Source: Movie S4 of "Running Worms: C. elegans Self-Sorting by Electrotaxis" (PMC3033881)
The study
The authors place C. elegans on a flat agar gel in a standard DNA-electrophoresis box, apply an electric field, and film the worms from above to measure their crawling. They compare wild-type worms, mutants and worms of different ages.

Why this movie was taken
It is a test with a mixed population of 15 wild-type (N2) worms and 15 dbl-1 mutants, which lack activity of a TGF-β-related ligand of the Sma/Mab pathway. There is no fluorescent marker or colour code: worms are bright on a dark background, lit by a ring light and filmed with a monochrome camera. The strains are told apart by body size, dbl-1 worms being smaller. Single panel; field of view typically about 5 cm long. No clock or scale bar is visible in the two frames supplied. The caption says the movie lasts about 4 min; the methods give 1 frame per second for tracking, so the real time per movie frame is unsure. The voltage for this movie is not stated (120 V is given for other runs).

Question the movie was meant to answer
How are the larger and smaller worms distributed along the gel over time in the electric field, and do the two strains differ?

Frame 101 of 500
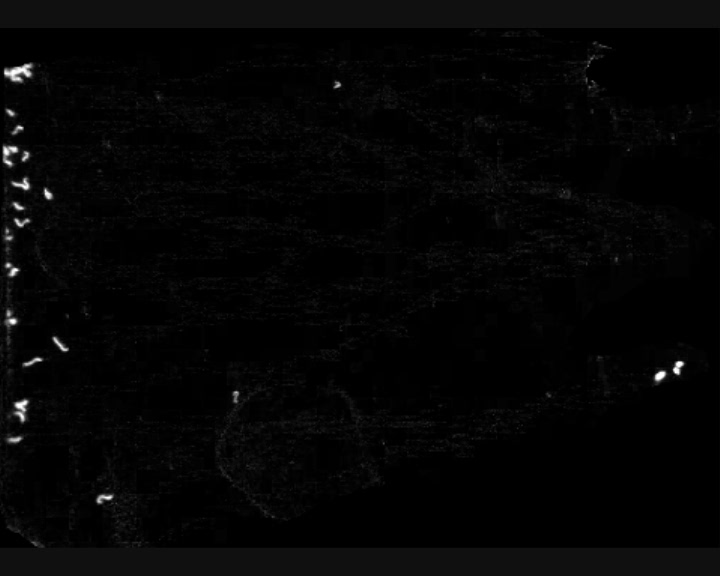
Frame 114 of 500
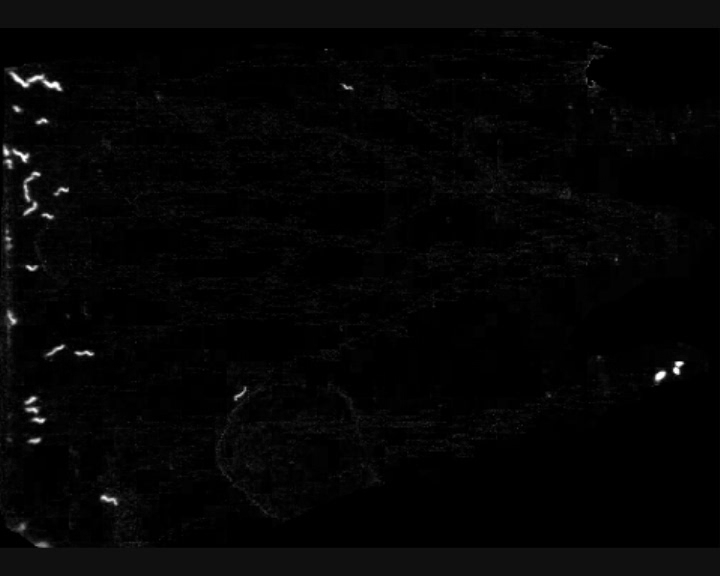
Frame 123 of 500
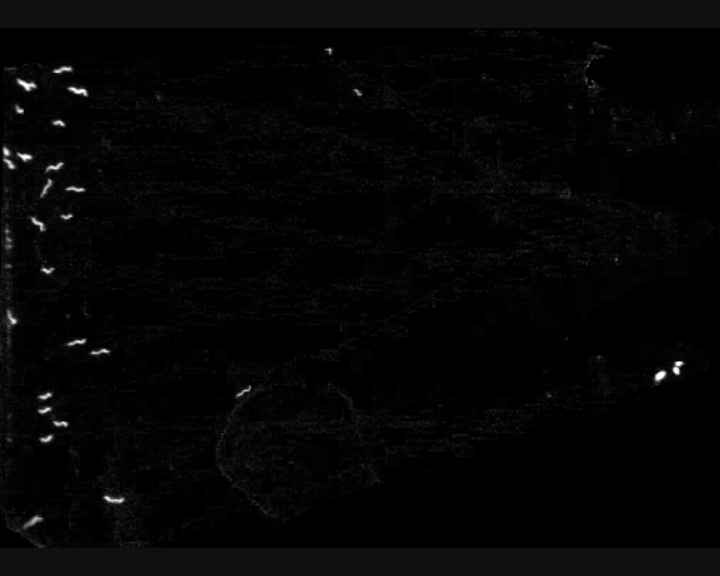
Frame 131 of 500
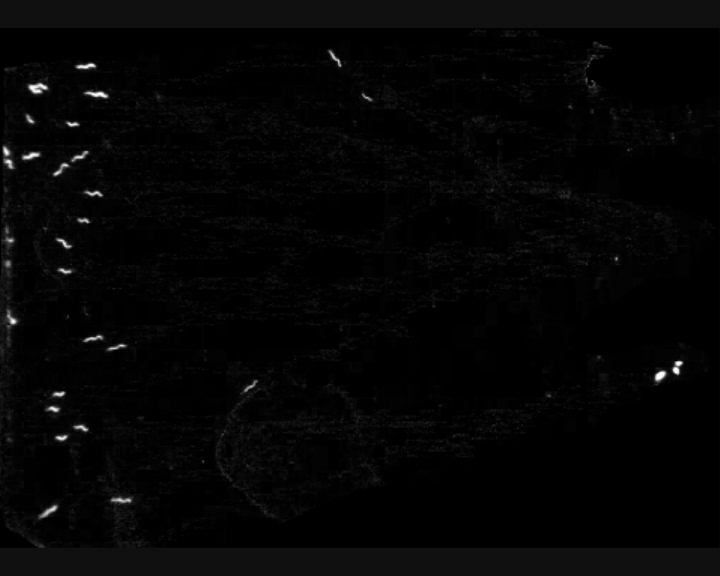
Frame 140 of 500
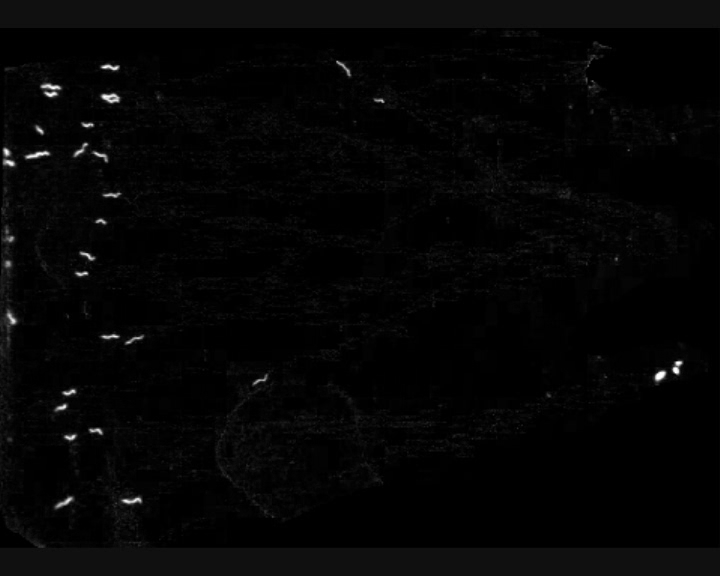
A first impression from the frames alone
Worms crossing nearly the same ground hold different, long-lasting headings. Seen in the sheets: the long worm from the upper edge runs steeply inward for well over 100 frames, then levels near the middle of the gel. The topmost long worm later runs almost level through the same stretch, even closer to the edge. Lower down, the isolated long worm climbs obliquely near the ring, while a short worm later crosses neighbouring ground almost along the axis. Inference: curved field lines or an edge effect alone should give neighbours similar headings, so these pairs weaken those explanations for the inward paths in the summary. Other work reports crawling at a field-dependent angle (PMC4801214). Individual worms may differ in preferred angle or keep it for long runs.

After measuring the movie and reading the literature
Neighbouring worms keep different headings in one field
In one electric field, about half of the worm pairs that crossed the same small patch of gel travelled at angles more than 20 degrees apart, and worms held their headings for roughly one to one and a half centimetres; whether each worm has its own preferred angle is not settled.

What cannot be tested comes first. No field map, voltage or repeat run of an identified worm is available, so the cause of each heading is untested. The matched test of whether reversals erase heading was not significant for correlation.

What is seen: worms on this gel do not share one local heading. Of 108 pairs of coexisting worm tracks passing within 20 px, 52 differed by more than 20 deg; 56 did not. Among 30 pairs passing within 20 frames of each other, 12 did. Consecutive 25 px steps of one worm differed that much in 38 of 420 cases. Neighbours differ by rms 24.4 deg, one worm over 25 px by 11.7. Movie S1, the only other movie with several worms, repeats the contrast: 19.2 against 6.9 deg.

Both named examples hold with corrections. The upper-edge worm crosses (336,59) at -44 deg; the topmost runner later crosses (338,63) at 0 deg (crops). The first worm levels only briefly, near a reversal. The ring worm climbs from 37 deg while the short worm about 27 px away is level, but these are neighbouring spots and the worms differ in size.

Place-fixed guides are at most a minor cause. Headings do bend inward, 5.3 deg per 100 px, but this explains about 13% of variance. A changing field is not fully excluded, because neighbour differences grow with time gap.

Does each worm own an angle? The evidence is divided. Heading correlation falls to 0.14 by 300 px, with an interval including zero, and 4 of 22 long tracks swing to both sides. Yet 8 of 22 stay on one side, and pure wandering predicts 0.13 at 200 px where 0.41 is observed (p=0.013). A per-worm term of about a quarter of the variance is mildly favoured (p about 0.04, 70 simulations). Across 20 turns, 8 changed heading by more than 15 deg and 11 by 10 or less. Against matched smooth stretches the correlation is not significantly lower (0.18 against 0.45, p=0.11), though the rms change is larger (p=0.007). I infer slow wander, perhaps with a modest personal offset.

The field-strength angle of PMC4801214 fits less well: it is bimodal at 6 V/cm, while these headings form one peak near zero.

The finding itself is in the source paper: orientation stays 'surprisingly constant' for a given worm, varies between worms, and its cause is unknown (Fig 2C legend). PMC3818405 describes a field-free counterpart. What remains new is small: local neighbour counts, and a hint that constancy fades over about 300 px, roughly 2 cm if the view is 5 cm wide.

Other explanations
1. A dominant stable angle per worm: for, first-third against last-third r=0.39 (n=24), 8 of 22 one-signed tracks, plateau to 200 px, per-worm term p about 0.04; against, correlation near zero by 300 px (wide interval), 4 of 22 cross both sides, the term is only about a quarter of the variance. About 10%.
2. Field-strength-dependent oblique crawling to either side: bimodal angles at 6 V/cm in PMC4801214. Here headings form one peak at zero (histogram only, no formal test) and the paper says 120 V gives almost parallel paths. About 7% as main cause.
3. Curved field lines or gel edge: a real inward trend, but 13-15% of variance, and 12 of 30 near-simultaneous neighbours still differ by >20 deg. Minor contributor; about 2% as main cause.
4. Field or surface changing: mean heading steady, but neighbour differences grow with time gap (rms 20.0 below 20 frames, 29.3 above 120), so a small contribution is not excluded. About 1% as main cause.
5. Tracking swap: track 25 meets a short worm at f179-206, but sizes (21.8 against 11.6) separate them; contrasts visible in raw frames.
6. Strain: both sizes vary (SD 19.2 long, 15.5 short); pair 2 mixes size with heading.

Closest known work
PMC3033881 (source, opened): nearest. Same claim - heading steady within a worm, different between worms, cause unknown. Left as new: only the local neighbour counts and the fall in heading memory by about 300 px.
PMC4801214 (opened): uniform field on agar; aligned at 1.5-3 V/cm, bimodal at 6 V/cm (mean 38.5 deg). Same spread of angles; 15 s movies, and bimodality not seen here.
PMC3818405 (opened): without a field, persistent paths, orientation memory of about a minute, directions of successive animals on one plate uncorrelated. Same kind of effect, no field.
PMC5662291 (opened): worms in thermal or chemical gradients still diffuse across them. Different stimuli.
Gabel et al. 2007 (cited by these, not opened): angle grows with field strength.

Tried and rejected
Intraclass correlation as proof of individuality (rejected: no-preference simulations reach it). Pure first-order wander as a full account (weakened: underpredicts the 200 px correlation). Unmatched reversal contrast of 0.19 against 0.71 (withdrawn: range restriction). Quadratic position map (14.5% against 13%). Single-peak reading of angles by histogram only. Mean heading over time (flat until the last block). Broken tracks of one worm counted as two (removed by requiring coexistence; result unchanged). Searches for individual electrotaxis angles found nothing closer.

